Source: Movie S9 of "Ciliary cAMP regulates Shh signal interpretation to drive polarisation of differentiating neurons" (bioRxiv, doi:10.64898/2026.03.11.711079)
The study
The authors film single cells in cultured slices of chick embryo spinal cord (neural tube) and ask how newborn neurons interpret Shh signals as they differentiate and form an axon.

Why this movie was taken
It is one of two validation movies for a reporter of Gli-mediated transcription, the output of canonical Shh signalling; the other shows a dividing progenitor. Here the cell is a differentiating neuron at the stage of axon extension, with no drug or knockdown. It was electroporated with mKate2-GPI (cell membrane, magenta) and GBS-NLS-KikGR, a nuclear protein made under Gli control. KikGR is green until photoconverted to red; after conversion, new green signal reports fresh Gli-driven production. Neurogenin-2 was added to promote differentiation. Left panel: magenta and green merged; right panel: green alone. White arrows are in the opening frame, which carries no clock and may precede photoconversion (not stated). Stacks were probably taken every 10 min; the clock, apparently h:min, ends at 11:50. No scale bar is evident.

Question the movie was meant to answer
What happens to green reporter signal in this neuron over time after photoconversion?

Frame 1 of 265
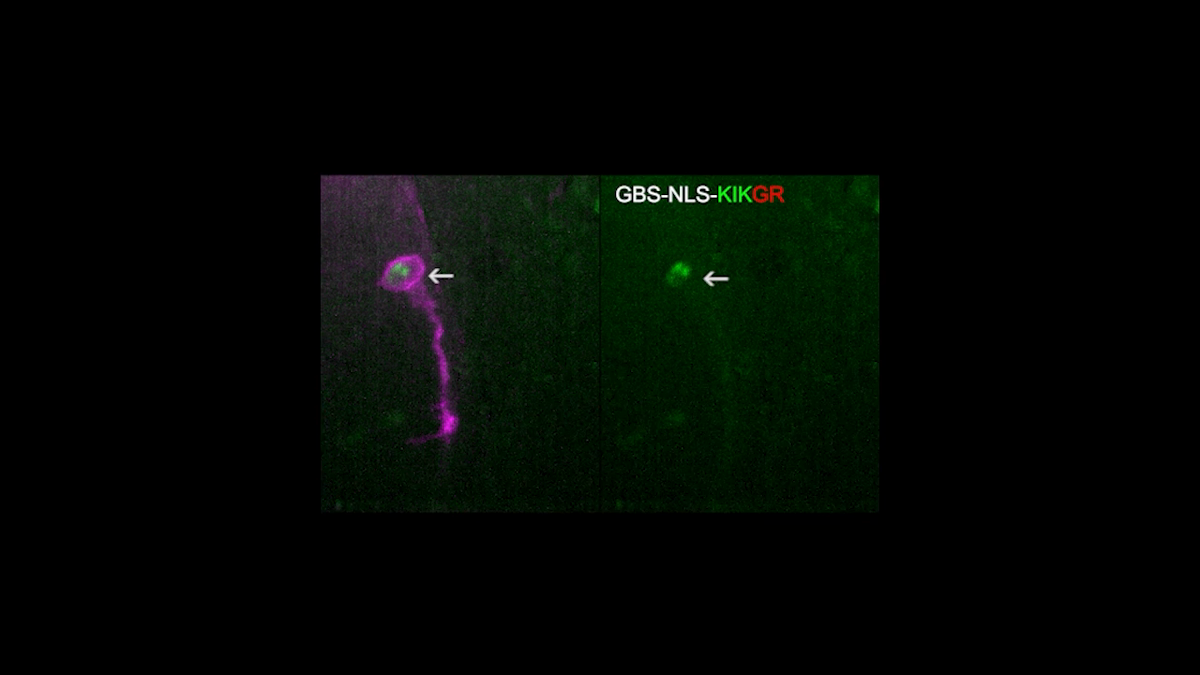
This newborn spinal neuron has already left its progenitor state and is extending an axon, pushed toward differentiation by added Neurogenin-2. mKate2-GPI, anchored in the plasma membrane, outlines a compact oval cell body and a single slender axon, which ends in a bright swelling with a thin side process, probably the growth cone sampling its surroundings.

In canonical signalling, known from other work, Shh binding to Patched releases Smoothened from inhibition, and signalling through the primary cilium favours activator over repressor forms of Gli. Gli activators then bind sites like those driving this reporter, and the NLS carries the resulting KikGR into the nucleus.

Unconverted KikGR already fills part of the nucleus unevenly, so Gli-driven transcription has occurred in this cell or its parent progenitor. That does not show the pathway is active now, because reporter made earlier can persist. Photoconversion is meant to remove this ambiguity: it switches the existing pool to its other form, so unconverted signal that later rises above any residue must come from newly made and matured protein. The test is whether this neuron still produces reporter while its axon grows. This frame has no clock and may precede conversion, so it is only a provisional starting point.

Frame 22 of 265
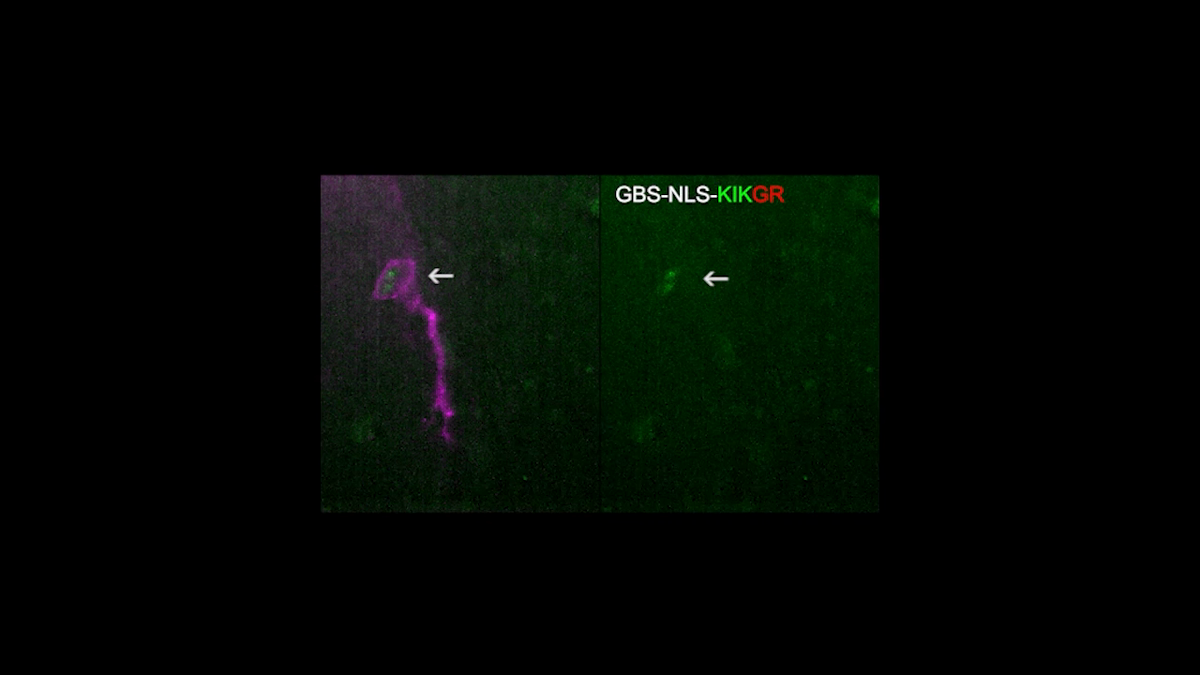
The neuron still carries unconverted KikGR made before filming, and that pool dims while the axon tip remodels. Across five successive images without a clock, the nuclear signal falls to roughly a third, with the largest drop at the first step, leaving two or three weak foci. The foci may be nucleoli, where basic NLS-tagged proteins often collect.

The fall does not show that Gli-driven transcription has shut off. Turnover of protein, bleaching by the imaging light or a small focal change could each produce it, and mKate2-GPI around the cell body weakens in the same images. A dividing progenitor in the companion validation movie also dims before its clock starts, yet later makes new reporter, so dimming at this stage is a poor guide to pathway activity.

Meanwhile the axon keeps its overall length but remodels its tip. The growth cone loses its side process, narrows, and later puts out a small fork, probably through actin-driven protrusions that are tested and withdrawn. How fast this happens cannot be told, because the spacing of these images is not given. The cell body becomes more angular and stays attached to the axon.

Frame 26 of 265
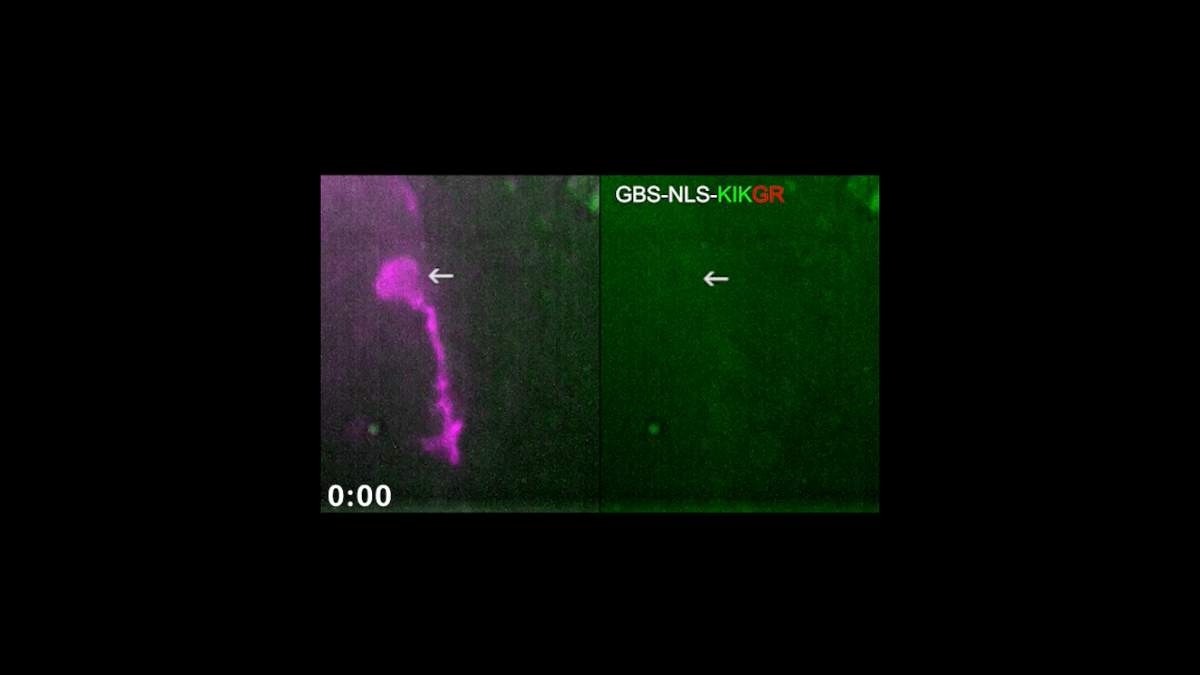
The neuron begins the timed experiment with no unconverted KikGR visible above background in its nucleus. The nuclear foci hold steady, then vanish in a single step as the clock starts at 0:00. That is too abrupt for ordinary protein turnover and fits photoconversion of the existing pool. The loss is not a dimmer display: background in the reporter channel rises at this step, and a cell at the edge of the field becomes brighter.

In the same step the cell body, until now a membrane rim around a dark interior, fills almost uniformly in the mKate2 channel. This is probably the converted KikGR, whose emission falls in the same range as mKate2. The axon and background brighten too, so changed display or projection contributes.

The axon remains attached and ends in a broad, branched growth cone slightly farther out. This need not be growth since the last image, because the interval across the step is unknown.

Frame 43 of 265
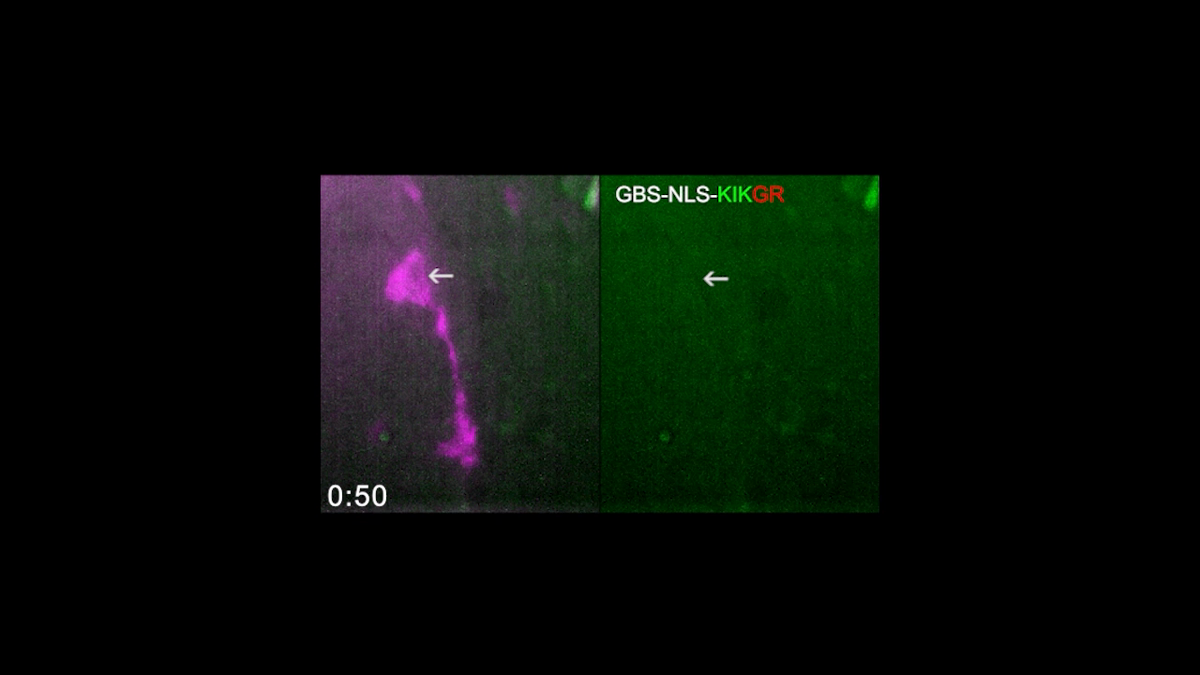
The neuron has built up no detectable new KikGR by 0:50, because its nucleus stays at background in the unconverted channel. This is too early to judge Gli-driven output. New protein must be transcribed, translated, folded and must mature its chromophore before it fluoresces, and in the companion movie of a dividing progenitor new reporter takes about four hours to become visible.

The axon is remodelling rather than clearly lengthening. Its growth cone rearranges between branched and compact forms, and short side processes near the tip, visible at 0:20, are gone by 0:30, probably actin-based exploration. The shaft thins between swellings, including a persistent one near the cell body, which may hold membrane or organelles. The cell body becomes more triangular, perhaps under changing cytoskeletal tension. Body, tip and a nearby speck shift together, so tissue drift explains most of the apparent displacement.

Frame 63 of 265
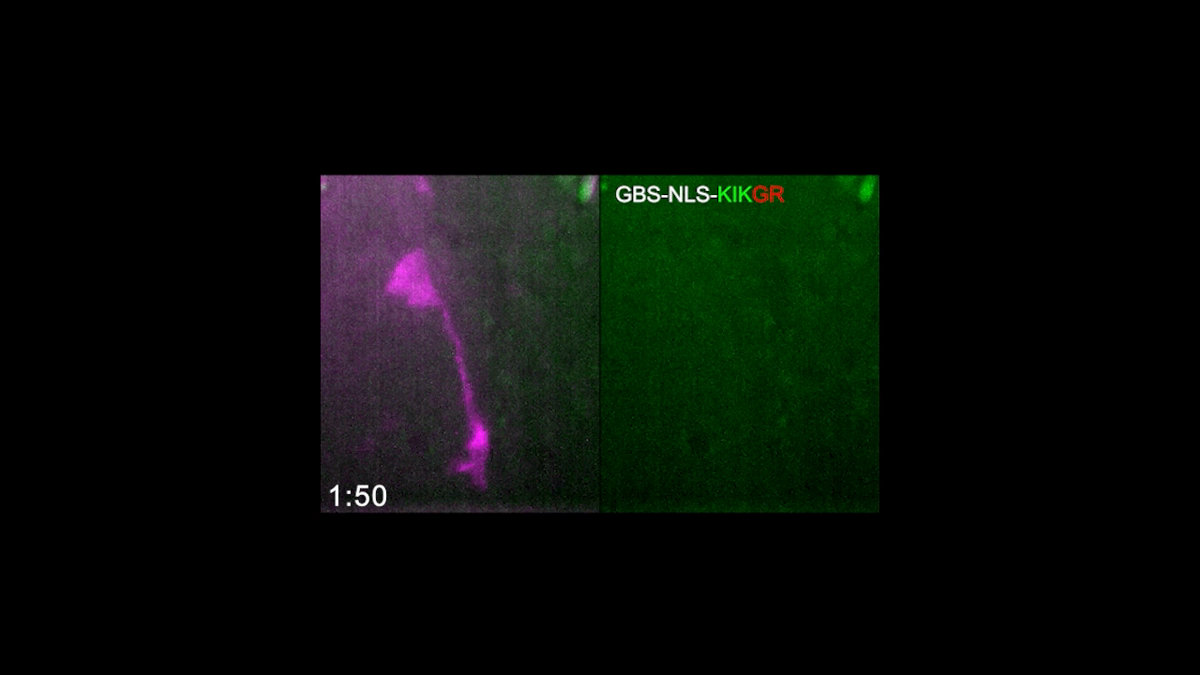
The neuron is now extending its axon while still showing no detectable new KikGR. By 1:50 its nucleus remains at background in the unconverted channel, which still does not separate silent Gli-driven transcription from the delay before new protein becomes visible. That delay is about four hours in the companion progenitor.

The tip lies about 10% farther from a nearly stationary cell body than at 0:50, so this is net growth rather than drift. The growth cone advances unevenly: it is forked at 1:00, compact at 1:10 to 1:20, then sends slender processes ahead of a bright, membrane-rich swelling. This fits actin-driven protrusion at the front, with microtubules and membrane probably consolidating behind it.

The swelling near the cell body lasts to 1:30, shrinks by 1:40 and is not visible at 1:50, leaving a smoother, straighter shaft. Its membrane may have been redistributed along the axon, or tension may have flattened it.

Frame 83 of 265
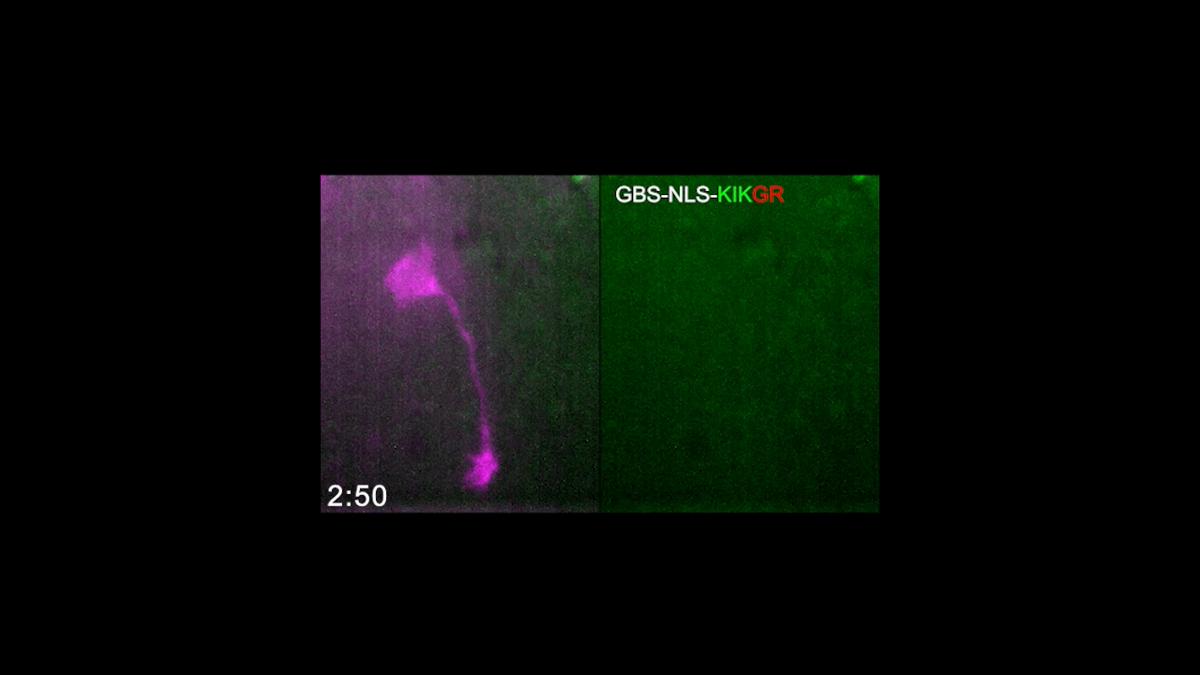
The neuron consolidates the axon it has built and still makes no detectable new KikGR. Its nucleus stays at background through 2:50. In a companion neuron treated with the Smoothened agonist SAG, new nuclear reporter is only becoming clear at about this time, so absence here begins to hint at low Gli-driven output without yet establishing it. A bright cell at the edge of the field slips out of view by 2:50; it glows in both channels, so it may be autofluorescent and was never a sure check on reporter detection.

The axon's leading edge shows little net advance. The growth cone is branched at 2:00 to 2:10, reaches slightly farther at 2:20 to 2:30, then draws in to a compact club by 2:40. Meanwhile its membrane-rich swelling moves forward into the earlier processes, and the shaft behind narrows. This probably reflects membrane and microtubules filling ground first explored by actin protrusions.

A bulge returns on the shaft near the cell body at 2:00 to 2:10, is joined by another farther out at 2:40, and both disappear by 2:50. They may be passing membrane or organelle packets.

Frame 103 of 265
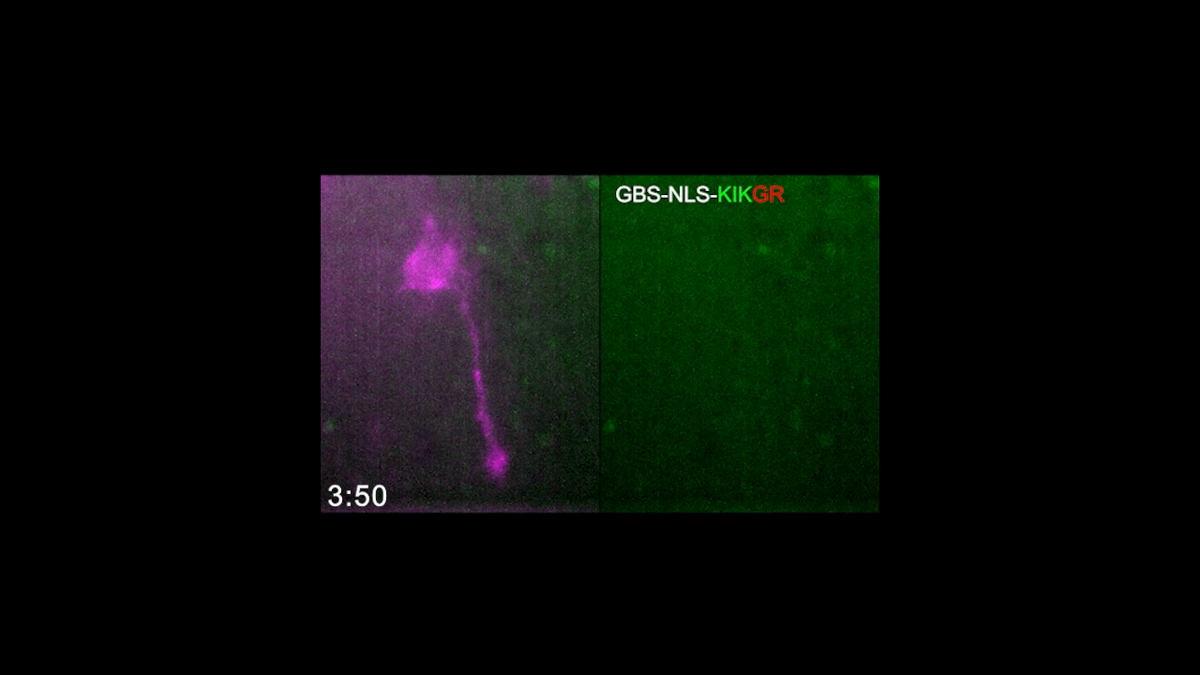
The neuron still shows no detectable new KikGR and is reshaping itself without clearly lengthening its axon. Through 3:50 its nucleus stays at background. The SAG-treated companion neuron has clear new reporter by this time, while the companion progenitor is just short of showing it, so low Gli-driven output is becoming the better reading. Faint specks appear beside the cell body and elsewhere in the slice, but they lie outside this nucleus and could be other cells or autofluorescent debris.

The growth cone spreads into an elongated, membrane-rich form at 3:00 to 3:10, keeps a foot-like side process at 3:20, then contracts by 3:30 to a small club. Short side processes sprout from the shaft just behind it at 3:40 and are gone at 3:50. This fits a pause in which actin protrusions form but are not stabilised by microtubules. Beads along the shaft at 3:00 to 3:10 soon even out, probably transient membrane or cargo packets.

The cell body rounds, then extends a process away from the axon by 3:50, suggesting cortical remodelling. Body and tip shift sideways together, so drift probably contributes.

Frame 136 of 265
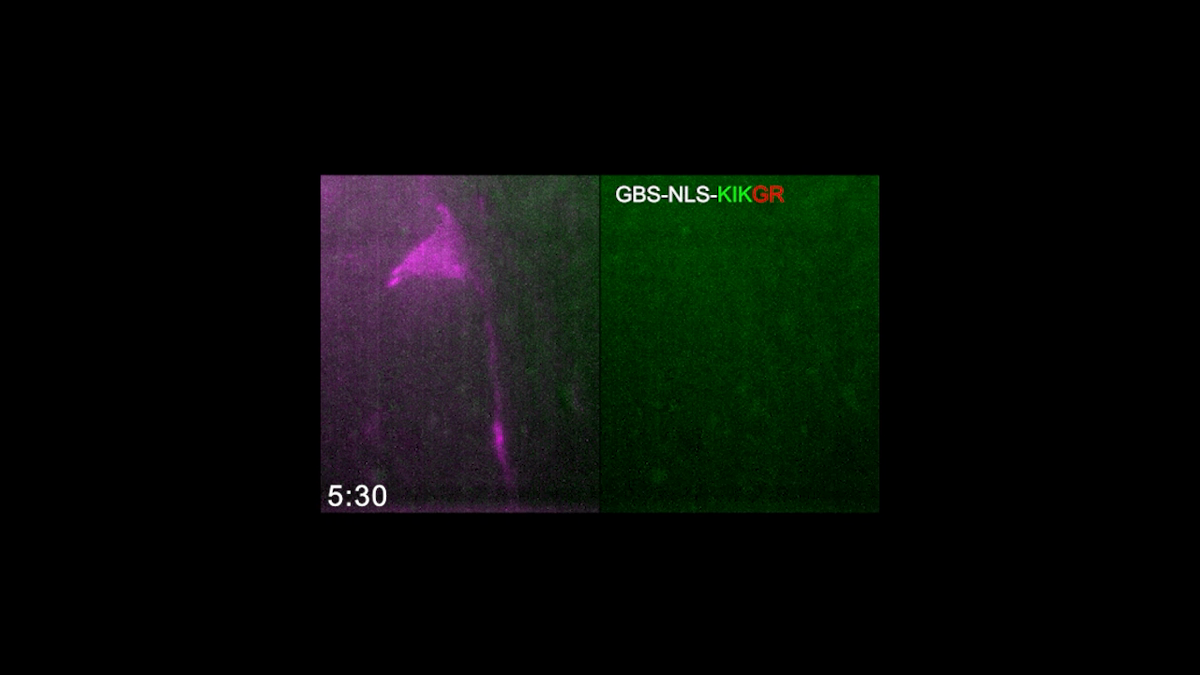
The neuron has still made no detectable new KikGR by 5:30. More than five hours without nuclear signal makes slow maturation an unlikely explanation and favours low Gli-driven transcription, although no clearly reporter-positive cell remains in view to confirm detection.

The axon is redistributing membrane while its tip advances little, if at all. The club-like growth cone shrinks by 4:20 into a slender, tapering end with a faint forward process. Swellings marked by mKate2-GPI occupy the mid-shaft at 4:00, then lie progressively nearer the tip, and one spindle-shaped swelling dominates the distal axon by 5:10 to 5:30. This fits outward movement of membrane or organelles, but several swellings could be forming and dissolving between images. The shaft behind thins and its base is barely visible at 5:30, probably through stretching or focal shift; detachment is not established.

The cell body meanwhile sharpens into a triangle, keeping its process opposite the axon and extending a pointed side corner by 5:30, probably through cortical actin remodelling and adhesion to neighbours.

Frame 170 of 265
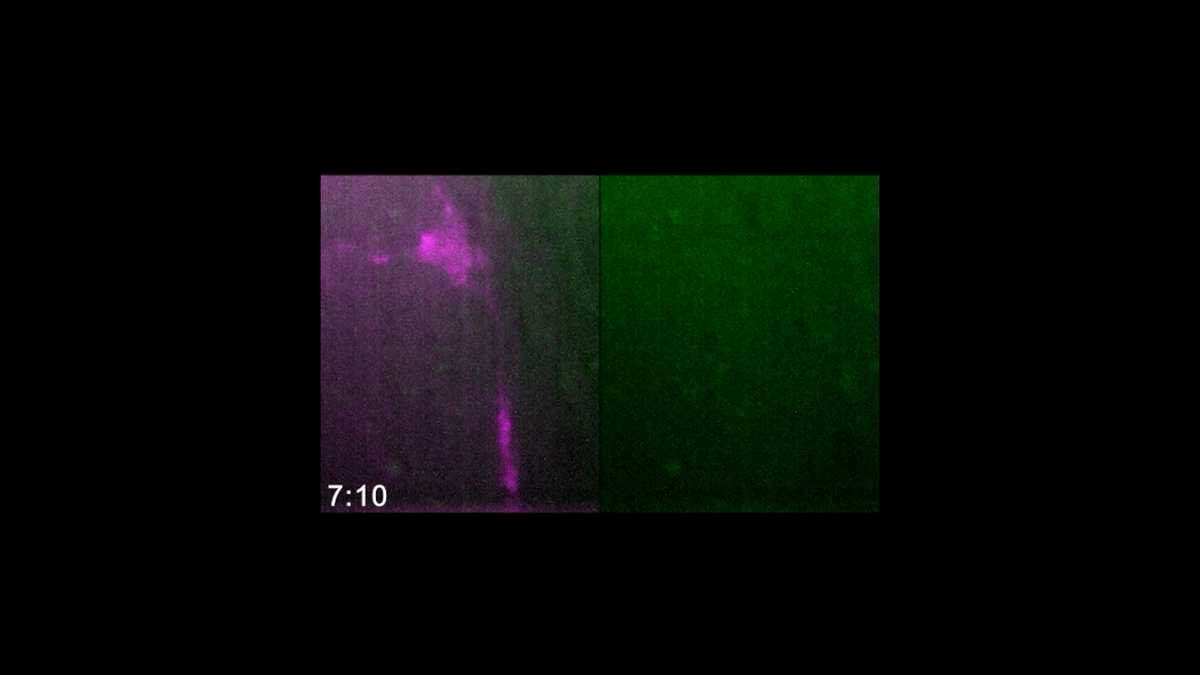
The neuron still shows no detectable new KikGR in its nucleus at 7:10, which continues to favour low Gli-driven output, although no clearly reporter-positive cell is in view as a check on detection.

The neuron is instead remodelling its cell body. The side corner shortens by 5:50, draws out again into a slender process at 6:10 to 6:20, is lost from view at 6:30 as the body rounds, and is back at 6:50. At 7:00 the process is long, with a bright end on a thin neck. By 7:10 the body is compact and irregular, and only a membrane fragment remains where that end had been. The fragment is therefore probably the end of a process whose neck is too thin or out of focus to see, and shedding is not established. Cycles of actin protrusion and actomyosin contraction probably drive these changes.

The axon remains attached: its base is continuous with the body at 6:20 to 6:30. The proximal shaft bows, then straightens by 7:10, probably as tension returns. Distal swellings merge into an elongated, membrane-rich segment. The tip advances little as it nears the field edge, while the body shifts away from it. Between 6:00 and 7:20 a faint speck beside the body shifts the same way by a similar amount, so deformation of the surrounding tissue probably carries the body along.

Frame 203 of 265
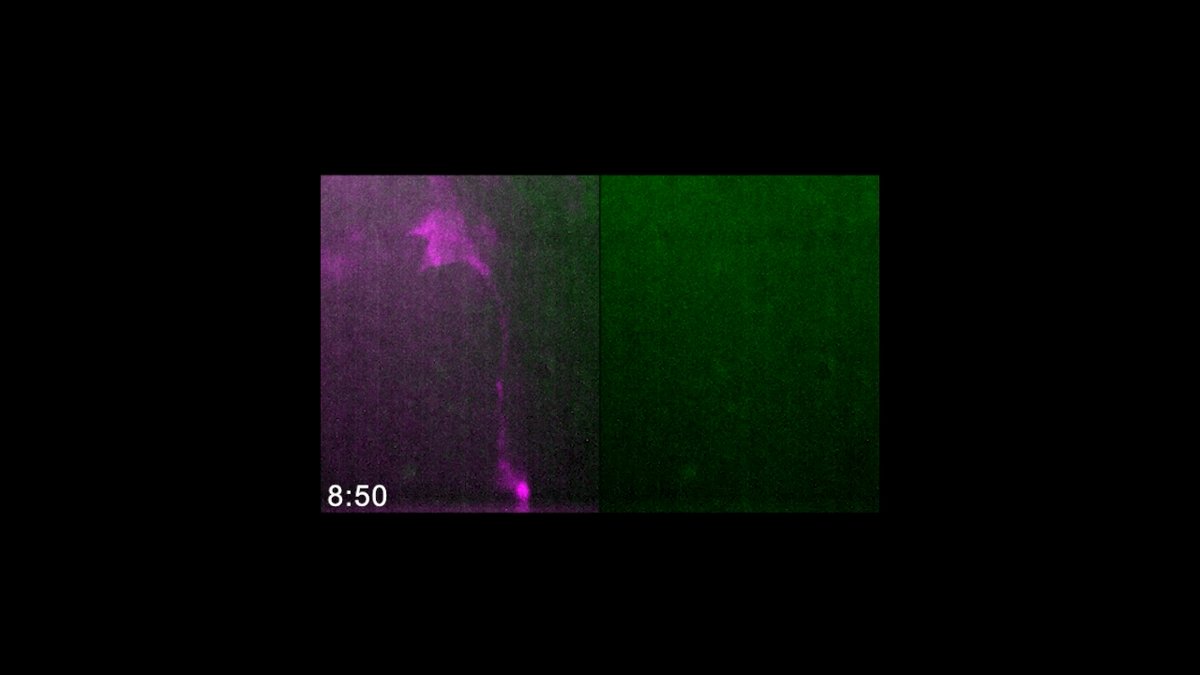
The neuron has still made no detectable new KikGR by 8:50. Its nucleus stays at background even where mKate2-GPI shows the cell body clearly, so losing the whole cell from focus is an unlikely cause. Low Gli-driven output remains the best reading, although very weak production could be missed.

The axon keeps its connection to the body while its membrane gathers distally. The long swelling thins between 7:40 and 8:10, then by 8:30 a compact, bright club forms at the tip and persists, with a thinner, slightly kinked shaft behind it. Membrane or organelles are probably collecting in a contracted growth cone. The tip lies at the field edge, so further outgrowth cannot be judged.

The cell body reshapes from a compact form into one with pointed corners, and a tapered axon base stands out at 8:10 and 8:50, probably through cortical tension and adhesion. The separate fragment is gone by 7:20, giving no support for lasting shedding.

